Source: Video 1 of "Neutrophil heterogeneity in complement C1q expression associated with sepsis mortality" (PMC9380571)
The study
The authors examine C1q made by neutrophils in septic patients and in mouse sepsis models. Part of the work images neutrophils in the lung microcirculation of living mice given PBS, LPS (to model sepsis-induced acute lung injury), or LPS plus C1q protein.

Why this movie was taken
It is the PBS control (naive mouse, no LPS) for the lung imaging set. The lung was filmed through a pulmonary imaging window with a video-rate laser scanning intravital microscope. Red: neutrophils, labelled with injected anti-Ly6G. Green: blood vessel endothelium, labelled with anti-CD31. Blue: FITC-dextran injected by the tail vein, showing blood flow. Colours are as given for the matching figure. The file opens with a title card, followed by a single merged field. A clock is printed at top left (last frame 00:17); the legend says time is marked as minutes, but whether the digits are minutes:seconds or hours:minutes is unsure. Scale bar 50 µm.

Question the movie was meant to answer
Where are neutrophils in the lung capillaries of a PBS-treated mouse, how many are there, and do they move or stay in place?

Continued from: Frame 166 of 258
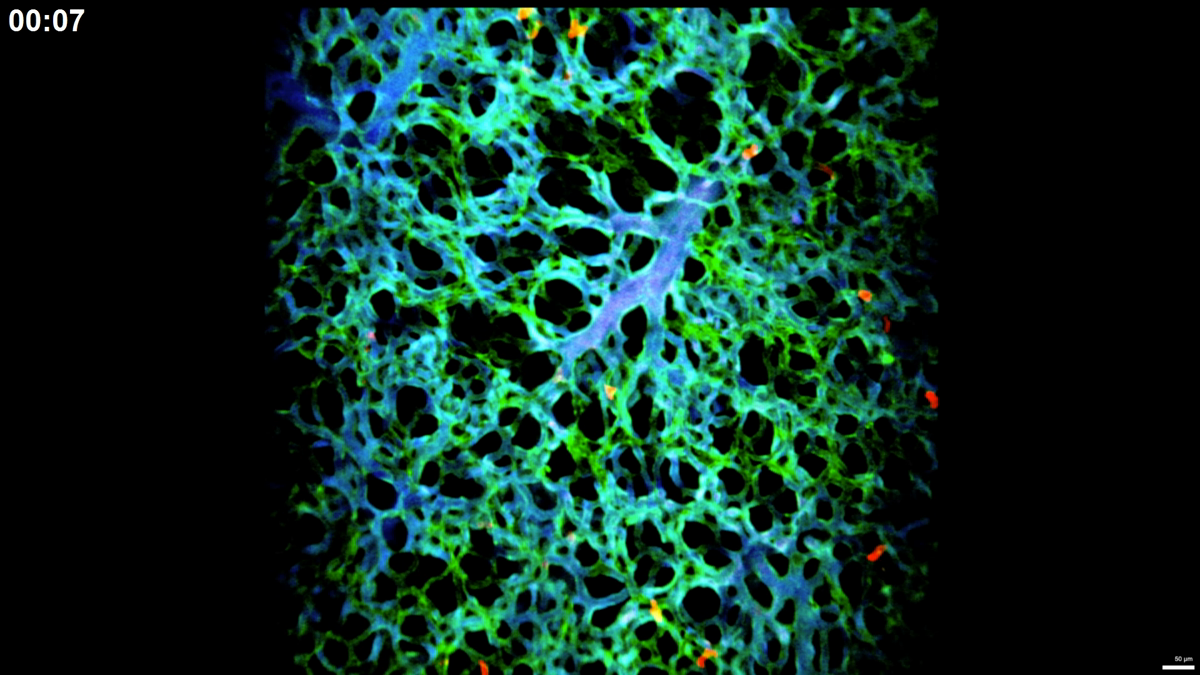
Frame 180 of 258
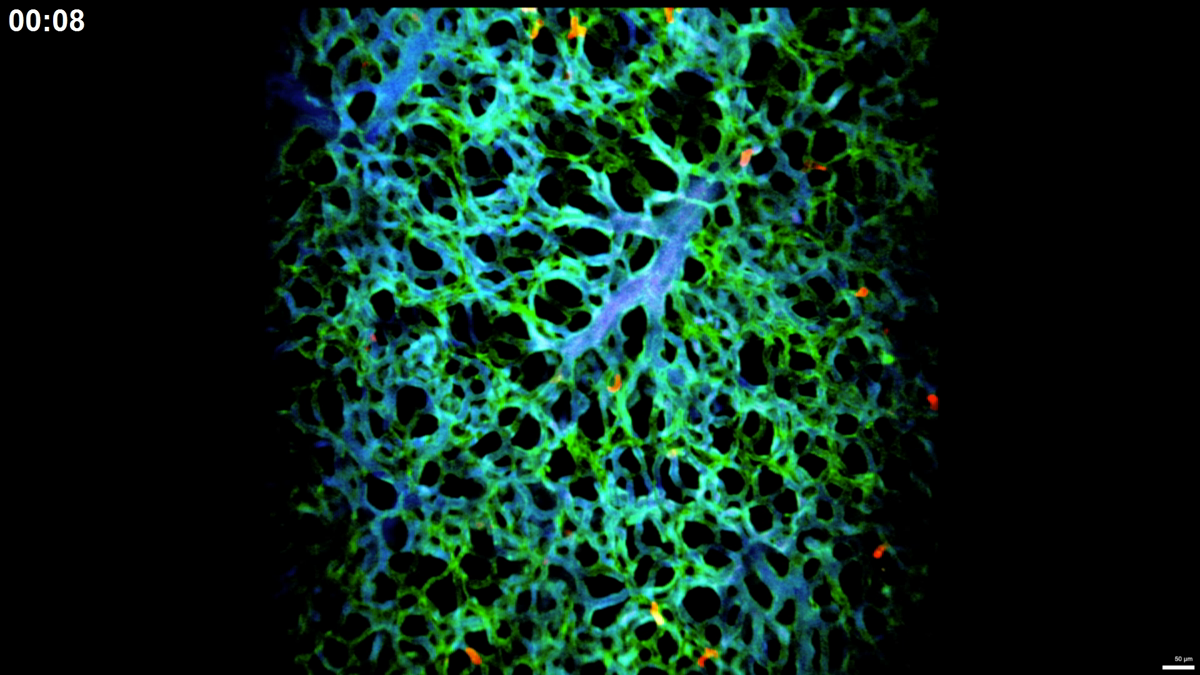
Neutrophils keep adjusting to the capillary bed in this one clock step, mostly by reshaping rather than travelling. The Ly6G-labelled cell that had stopped below the branching vessel changes from a wedge to a hook curving around the edge of an air space, shifting by less than its own length. Probably it is bending into another arm of the junction while part of it stays behind; crawling or flow pushing on a soft cell could both do this. A neutrophil near the lower border moves about a cell length inward, and another beside the branching vessel's wide end turns more upright.

A faint signal appears between air spaces and others fade, but capillaries also come into view across air spaces that looked empty, so the lung has probably shifted slightly in depth. These changes therefore need not be arrivals or departures, nor newly opened capillaries. Dextran still surrounds the hooked cell, so it is not visibly stopping local flow.

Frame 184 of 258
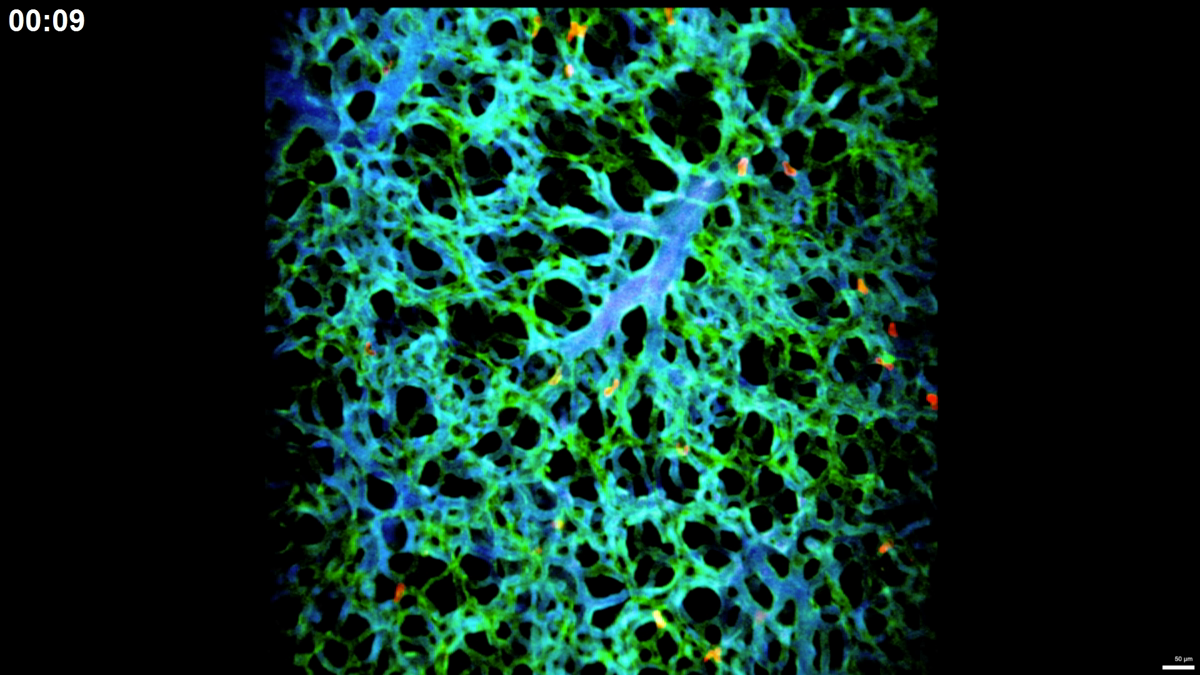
Neutrophils keep turning over at individual sites while others hold on. The Ly6G-labelled cell that had hooked around the air space straightens into a slanted form at almost the same spot, so its bend was a brief reshaping rather than a committed turn. Such flexing fits a soft cell held in a junction, with or without adhesion.

The neutrophil near the lower border disappears, and one appears between air spaces several segments away, about 130 µm by the doubtful scale bar. If it is the same cell, it moved much faster than its neighbours, as when flow frees a paused cell, but replacement is equally possible.

The signal at the branching vessel's narrow end strengthens in place, just as capillaries come into view across the adjoining air space. A cell held there and returning to focus would explain this, though a new cell could have lodged. CD31 and dextran also look stronger across the tissue, so a change in depth or signal may explain some other newly visible neutrophils. Two now lie close together near one margin, but no large cluster forms and perfusion continues.

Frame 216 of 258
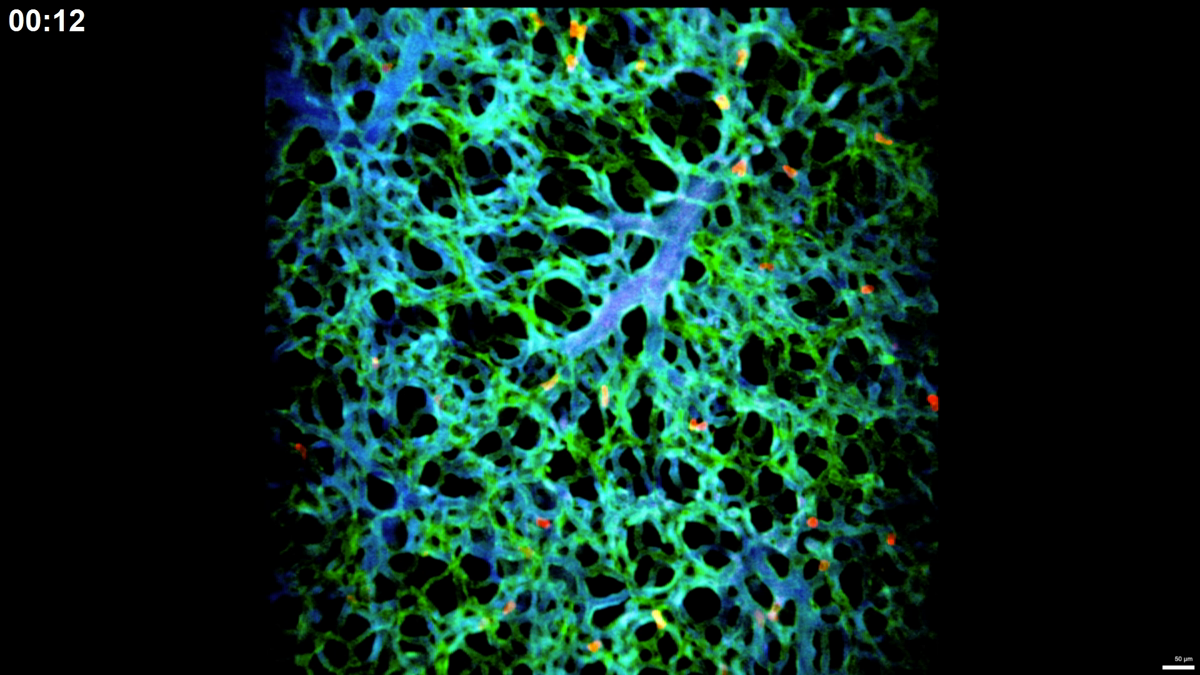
Neutrophils continue to turn over among the lung's capillaries, and more are now held in view: Ly6G-labelled signals rise from about twenty at 00:09 to the mid-twenties at 00:11 and about thirty at 00:12. In the last step roughly nine sites fill while three empty, mostly in the lower field. The mesh stays in register and keeps its pattern, so a large depth shift is unlikely, though small focal changes or cells brightening could still raise the count.

Two neutrophils appear by 00:11–00:12 in capillaries near the branching vessel's wide end, while the close pair near the margin has gone by 00:11. That pair was therefore a transient encounter rather than the start of a cluster.

Below the vessel, the slanted neutrophil turns upright by 00:10 and then stays, beside the persistent signal at the narrow end. This fits alternating brief reshaping and longer pauses. The Y-shaped neutrophil near the margin also keeps its junction. A neutrophil farther below holds its place from 00:11, after a small shift or replacement. Dextran still surrounds these cells, so retention coexists with flow, consistent with a marginated pool; whether adhesion or tight fit holds them remains unresolved.

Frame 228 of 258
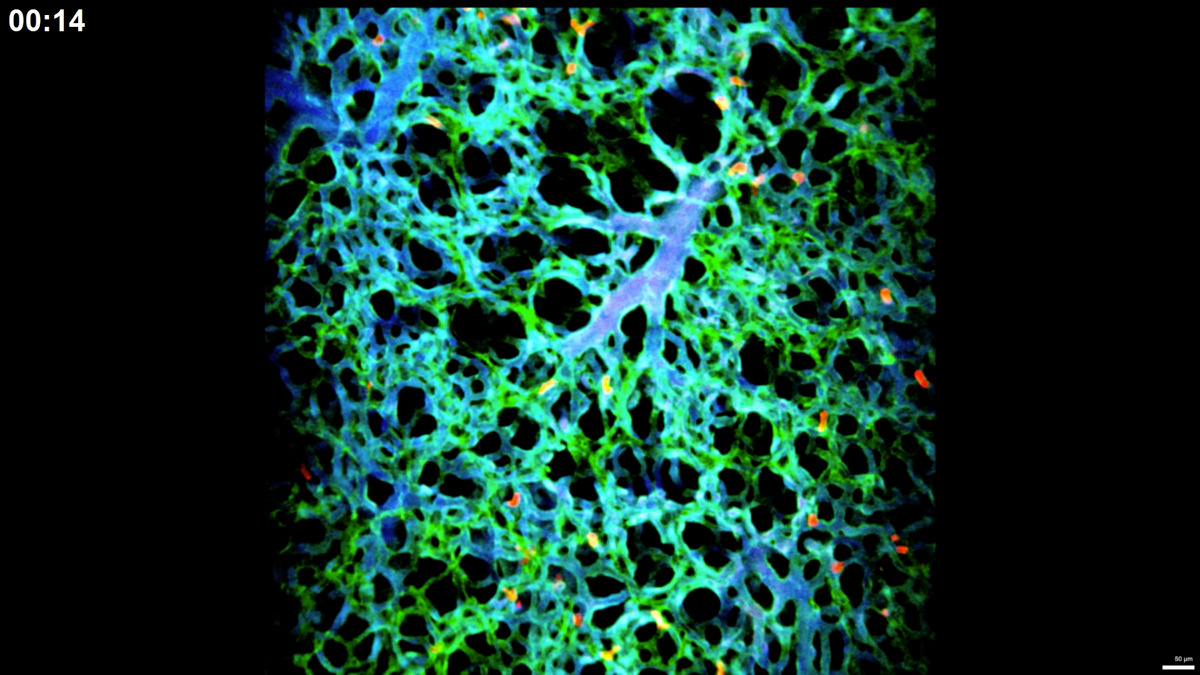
The lung now holds visibly more neutrophils: Ly6G-labelled signals stay near thirty at 00:13, then reach the mid-thirties or slightly more at 00:14, when about fifteen sites fill and eleven empty and several cells appear across the lower field. Flow is probably delivering cells faster than these capillaries release them for the moment. The largest air space keeps nearly the same size, which argues against a large change in inflation there, although the whole image is also somewhat brighter and may reveal some fainter cells.

Retention stays selective. Both neutrophils below the branching vessel remain with little reshaping, as do those beside the largest air space and near the vessel's wide end. Meanwhile, a neutrophil farther below the vessel is gone by 00:13, and another appears then and is gone by 00:14. In the lower field, a cell probably advances in two small steps, changing shape, as if negotiating successive segments.

The newcomers are scattered among dextran-filled capillaries, though several gather loosely in one part of the lower field, with no compact cluster or visible loss of perfusion. This still fits a dynamic marginated pool, so one higher count need not mean inflammation.

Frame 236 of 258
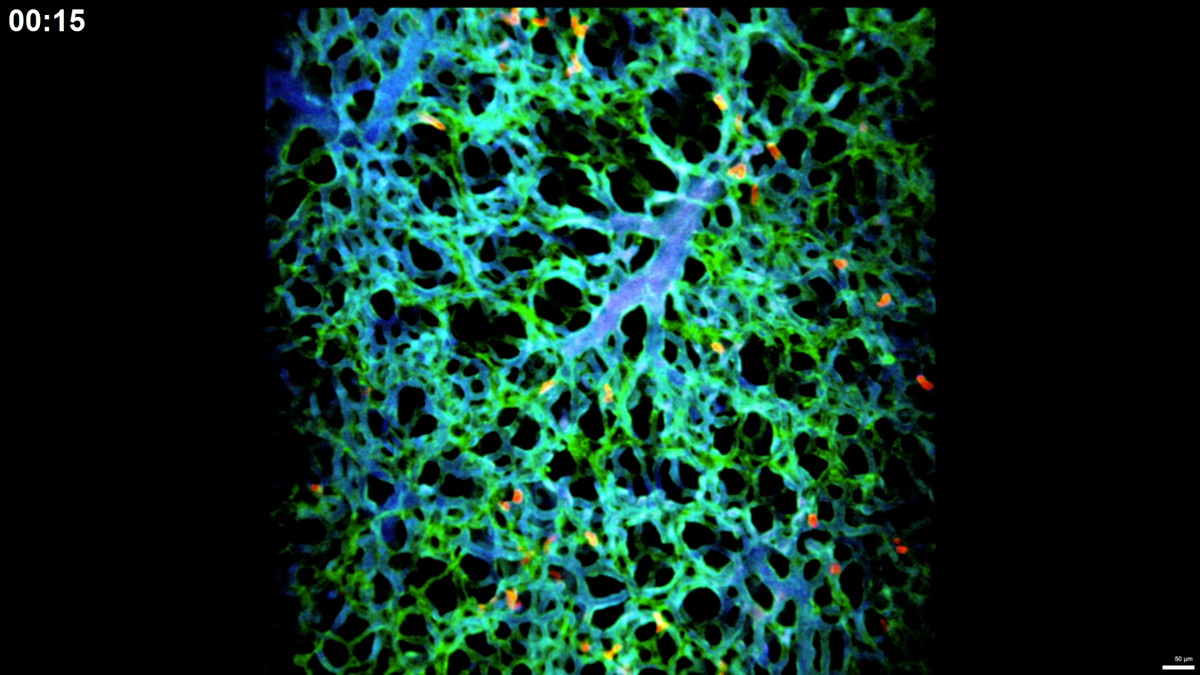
Neutrophil arrivals and departures now roughly balance: the Ly6G count holds in the mid-thirties after its earlier rise, while about ten sites fill and a dozen empty. A stable total therefore hides rapid exchange. One of the departures is from a capillary on the side toward the tissue's margin, and two signals appear in separate segments between there and the branching vessel. Whether either is the departed cell cannot be told, because the path fell between time points.

Many held cells keep their places. At the branching vessel's narrow end, one slender neutrophil barely changes, while its neighbour below the vessel becomes thinner and kinked and extends slightly farther from the vessel, probably bending into the next segment. Beside the vessel's wide end, one cell stays while the signal next to it lengthens and turns along a capillary.

In the lower field, a neutrophil gains a second lobe across a junction. It could be straddling two arms, or a second cell may have lodged beside it. Dextran still fills the surrounding mesh, so neither this contact nor the higher count has visibly impaired flow.

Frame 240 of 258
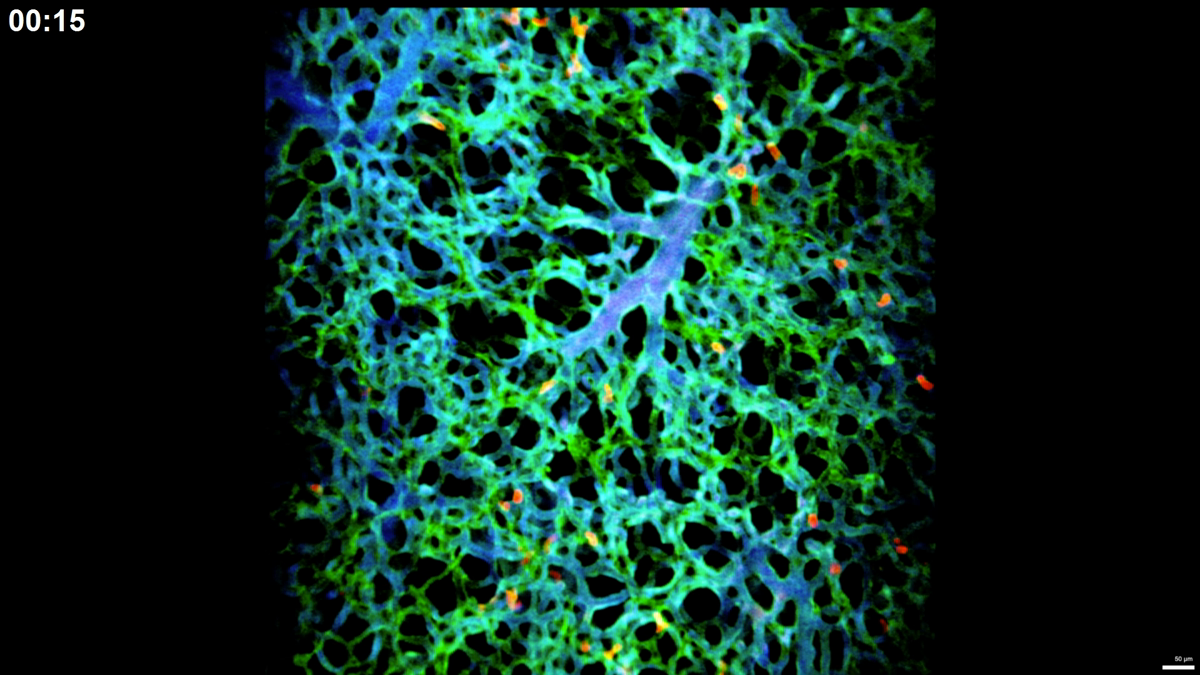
The lung shows no biological change here: every Ly6G-labelled neutrophil keeps its place and outline, and the clock stays at 00:15. This is probably one time point held on screen, so it adds no evidence of retention.

The held view does show that neutrophils are unevenly spread. About five signals sit loosely around the branching vessel's wide end and the neighbouring large air space, and nearly half of the mid-thirties total lies in the lower field. The broad, dextran-filled mesh on the other side of the vessel, about a fifth of the field, holds only about two, among them one elongated cell lying along its capillary; it was also nearly empty at the earlier time points. Plasma supply alone therefore does not predict where neutrophils are held. Local segment width, junction geometry or how many cells each branch delivers could matter more. Chance is a weaker explanation for a region that stays sparse, though this is one field. The cells near the wide end remain mostly separate, with dextran between them, so this is a loose grouping rather than a plug.

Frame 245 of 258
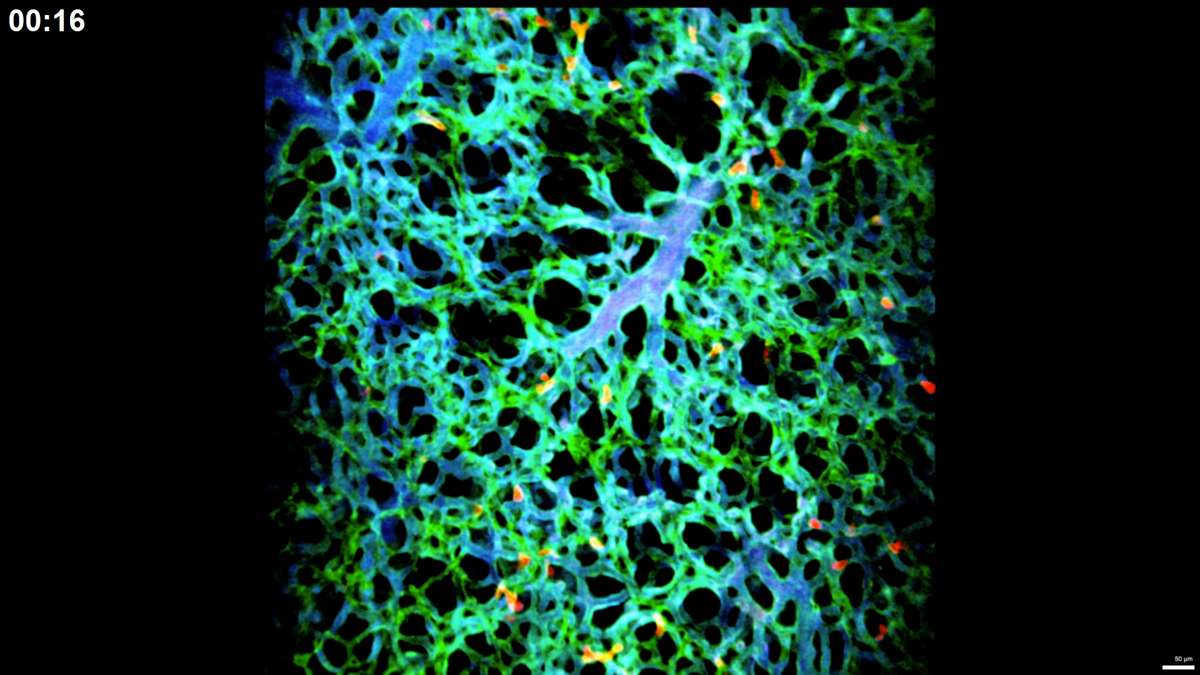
Neutrophils keep exchanging places in the capillaries while long-held cells persist, and more now lie in contact. At the branching vessel's narrow end, the slender neutrophil's signal gains a second lobe. A second cell has probably lodged against it, though one cell bent into another arm would look similar. Its neighbour below the vessel, kinked a step earlier, straightens a little but stays, so retention there still differs from cell to cell.

Around the vessel's wide end, one cell stays, another kinks along its segment, and a third becomes fuller, while a signal beside the largest air space disappears. Toward the nearby margin, one neutrophil is gone and another strengthens a few segments away; passage, replacement or a small focal change would all fit.

In the lower field, two signals lengthen into multi-lobed forms, larger than any single signal seen so far and probably small groups of two or three cells. Several other cells lie within a few segments of one of them. Brief contacts are expected where slow cells share narrow junctions. Dextran still fills the surrounding mesh, so they have not visibly obstructed flow.

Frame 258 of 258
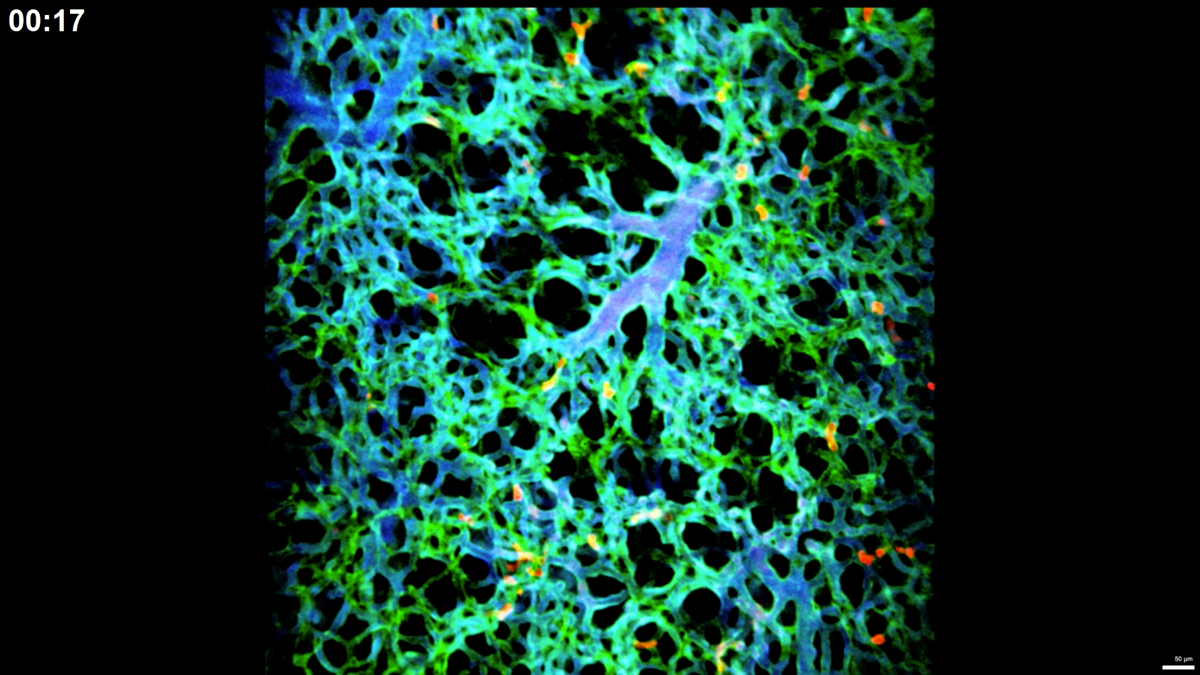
Neutrophils end the recording more numerous and more grouped, though still divided between held and moving cells. At the branching vessel's narrow end, the two-lobed signal becomes one slender form reaching back toward the vessel; it could be a single cell straddling the junction or two cells end to end. Its neighbour below the vessel barely changes, and the Y-shaped neutrophil near the margin still holds the junction it occupied when tissue first appeared.

In the lower field, one multi-lobed group is gone and another breaks up, but about half a dozen signals now crowd the capillary segments just beside it, some joined into a branched chain that follows the mesh. Neutrophils are therefore gathering in that neighbourhood even as individual contacts loosen; whether the group would last cannot be known. Near the tissue's margin three signals lie in a row, and an elongated one appears between there and the vessel; their routes were not seen. The largest air space loses over a third of its open area as dextran-filled vessels appear at its edge, so a local change in inflation or depth may contribute to the turnover there.

Dextran still fills most capillaries, including around the group. Overall, this PBS lung goes from about a dozen to around forty neutrophil signals, some retained and others exchanging, without visible loss of perfusion. That fits a marginated pool that is growing or being drawn in, although adhesion and tight fit remain unseparated.

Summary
Lung capillaries form a dense CD31-lined mesh around the air sacs. Other work shows many segments are narrower than a neutrophil (under 5 µm, PMC12126238), so these cells must deform, pause and move on, forming a marginated pool. In this PBS-treated mouse, about a dozen Ly6G signals are scattered through the dextran-filled mesh at 00:00–00:01. One neutrophil below the branching vessel probably lengthens, advances toward it by 00:05 and remains nearby, flexing between 00:07 and 00:10 and then staying to 00:17. A Y-shaped neutrophil near the margin holds one capillary junction at all eighteen time points. Elsewhere, cells appear, vanish or shift between clock steps. Signals number about twenty at 00:09, about thirty at 00:12, the mid-thirties at 00:14–00:16 and around forty at 00:17. Arrivals probably outpace departures, although small changes in depth, inflation or brightness may contribute. Even when the total is steady, about ten sites fill and a dozen empty in one step. Late contacts form and loosen, but cells gather in one part of the lower field, ending as a group of about half a dozen. Dextran still fills most of the mesh at the end, so retention has not visibly impaired perfusion. Squeezing, crawling and adhesion cannot be separated here.

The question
The movie answers this partly. Neutrophils lie mainly in capillaries and their junctions between air spaces, with none resolved in the branching vessel's lumen. Signals number about a dozen at 00:01 (frame 113), under 20 at 00:07 (frame 166), about thirty at 00:12 (frame 216), the mid-thirties at 00:14 (frame 228) and around forty at 00:17 (frame 258). They do both: a few sites stay occupied throughout while cells reshape, and other signals shift, appear or vanish within a step. Exact numbers, speeds and dwell times remain unclear, because identities are lost between time points, fast cells may be missed, and the clock and scale are doubtful. In the companion clips, counted the same way, the LPS lung shows roughly 150–200 signals, and the LPS plus C1q lung falls from the sixties to the low forties. The PBS lung starts far below both but ends near the C1q clip. With one field each and separate display settings, this is not a measured treatment effect.

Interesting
Neutrophil signals roughly triple without LPS. Imaging, the window or anti-Ly6G might recruit cells, or focus may have changed. The rise is clear in both number and labelled area, while the Ly6G-channel background in the mesh rises little; its cause is not clear. Test with longer recordings, depth stacks, a genetic neutrophil reporter and varied laser exposure.

Some junctions hold a neutrophil signal far longer than others: the Y-shaped cell near the margin persists at every time point, and so does the site below the branching vessel once its cell arrives. The vessel's narrow end also recurs, though its signal fades from 00:03 to 00:08. These could be slow cells or sites that repeatedly capture cells, through narrowness or local adhesion molecules. Persistence is clear, mechanism a guess. Test with faster imaging, photoconverted neutrophils, diameter measurement and integrin blockade.

Neutrophils stay sparse throughout in the well-perfused mesh on one side of the branching vessel, but gather late near its wide end and especially in the lower field. Local delivery, segment geometry or signals from cells already held might direct retention. I am fairly sure of the pattern in this field, but it is one field. Test by mapping red-cell velocity and segment width against dwell time across several fields and mice.

